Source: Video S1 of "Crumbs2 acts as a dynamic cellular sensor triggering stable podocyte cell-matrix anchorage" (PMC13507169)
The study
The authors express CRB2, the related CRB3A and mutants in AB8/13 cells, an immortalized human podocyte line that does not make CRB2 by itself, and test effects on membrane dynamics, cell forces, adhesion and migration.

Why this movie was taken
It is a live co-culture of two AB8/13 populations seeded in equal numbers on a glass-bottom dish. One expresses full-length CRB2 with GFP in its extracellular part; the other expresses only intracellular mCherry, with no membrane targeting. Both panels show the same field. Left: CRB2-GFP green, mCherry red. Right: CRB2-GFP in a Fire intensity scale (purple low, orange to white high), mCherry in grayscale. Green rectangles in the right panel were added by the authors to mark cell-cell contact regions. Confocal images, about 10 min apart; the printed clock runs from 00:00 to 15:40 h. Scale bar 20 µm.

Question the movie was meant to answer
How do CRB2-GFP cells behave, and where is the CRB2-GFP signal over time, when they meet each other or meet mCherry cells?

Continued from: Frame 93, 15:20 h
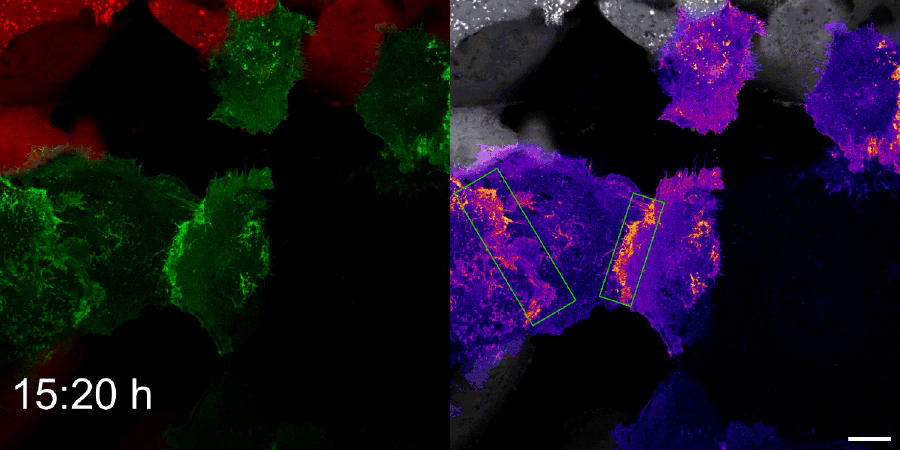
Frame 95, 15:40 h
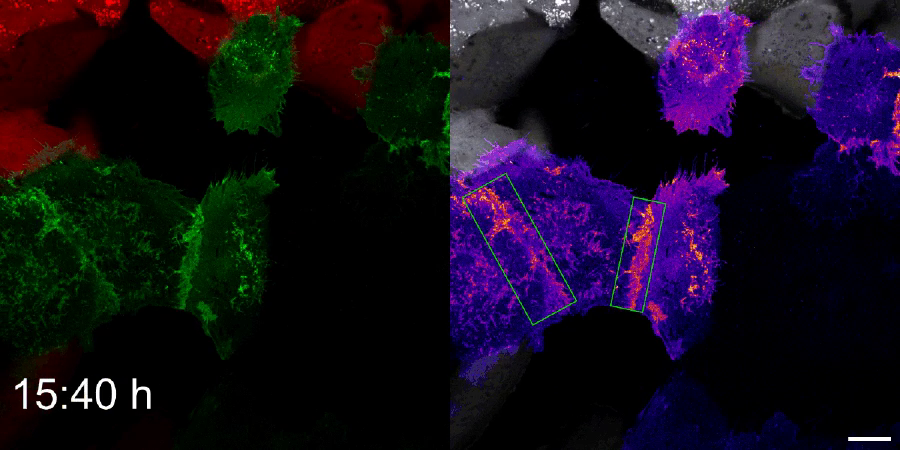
The older CRB2-CRB2 contact reorganizes rather than dissolving. Its fragments pass through broad, moderately bright lobes at 15:30, then resolve by 15:40 into a thin, nearly continuous line ending in a branched patch. Overlapping lamellae withdrawing to a narrower border would explain this, with CRB2 retained there by binding in trans or by residual folding. Both bands keep dimming along with the cells around them, so the lower brightness alone should not be read as loss of CRB2.

The second contact also straightens. Its jagged band splits at 15:30 into a bright edge and a dimmer sheet, then becomes a more even ribbon, probably as overlap and tension rearrange it. A new patch appears just beyond its lower end.

The larger cell shows many fine surface clusters again, through renewed folding or because a different level of its surface is in focus. The small cell's far-side clusters disperse and regather into a row beside its very dim neighbour, so enrichment without a CRB2-rich partner persists to the end. CRB2 stays low over the mCherry neighbour. Overall, CRB2-CRB2 borders favour lasting but continually remodelled enrichment; these images alone cannot prove trans binding.

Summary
CRB2 spreads at low density over the podocyte surface and redistributes as actin-driven protrusion and contractile retraction reshape the cells. At CRB2-CRB2 contacts it gathers into dense, branched bands, probably because mobile CRB2 is trapped by binding in trans, though overlapping or folded membrane could contribute. Early contacts were unstable. The older band faded by 02:10 and rebuilt from 04:30. The second contact formed at 01:00–01:10, peeled apart through thin threads by 03:20, and re-formed at 04:50. From then on both bands stayed attached through repeated retraction, respreading and tug-of-war, pivoting and broadening into sheets by 12:20. The second contact lengthened around 13:50, after an mCherry lobe left the cleft and that cell rounded up for good. In the last hour both bands dimmed together with the surrounding cell surfaces, probably largely an imaging effect, while the older one broke into fragments by 15:20 and resolved into a thinner line by 15:40. Where CRB2 lamellae met or crossed mCherry cells, the signal was usually low and enrichment transient. Surface clusters came with many retractions and often vanished on spreading, which suggests membrane folding.

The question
The movie answers the question partly. It clearly shows where CRB2 goes: cells carrying CRB2 meet, adhere, separate and re-adhere, and borders of the two followed contacts gain dense CRB2 within about 10 minutes (01:00–01:10, 04:50). Later bands last for hours (06:30, 12:20, 15:40). Not every touch does this: the small cell's link to the upper-right cell (04:40) and the bridges between the top and upper-right cells (13:40) gained only spots and then parted. CRB2 cells also touch and overlap mCherry cells, but form no comparably lasting band there (06:30, 12:20). The contrast is imperfect, because clusters appear beside mCherry cells (02:00, 06:00–06:10) and in cells with no CRB2-rich partner there (00:00, 12:20). The preference therefore lies in persistence more than brightness. Trans binding fits, and homophilic binding of extracellular domains has been suggested to stabilize other Crumbs proteins at the membrane (PMC5829512), but it is not proven here, since no membrane marker controls for folding, and only a few contacts are followed.

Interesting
1. Contacts became more durable: the second peeled apart by 03:20, but after re-forming at 04:50 it lasted to the end. Junctions may mature by recruiting other adhesion or actin-linked proteins. Confidence is low to moderate, with one such contact. Test: image cadherin and actin alongside CRB2, measure CRB2 FRAP against contact age, and compare tail mutants.

2. Surface clusters often appeared on retraction and vanished on spreading (left-hand cell, 01:20–02:00; larger cell, 13:40–14:00). CRB2 may mark folds that store membrane. I am moderately confident of the coupling, less of its cause, since some clusters persisted through spreading. Test: co-image a neutral membrane marker, use electron microscopy, and stretch cells or inhibit myosin.

3. Contact bands broadened into feathered sheets (12:20), then narrowed (15:40). Partners may overlap or interdigitate, loosely recalling foot processes, though that parallel is speculative. The same study's two-colour co-culture supports overlap: CRB2 from both partners shares one feathered fringe, which widens over the first hour of contact; there CRB2-GFP is about twice its level in the cell's own lamella, its partner's CRB2 only slightly raised. Confidence in overlap is moderate to high. Test: use z-stacks or super-resolution on such two-colour contacts, and delete the extracellular domain in one partner.

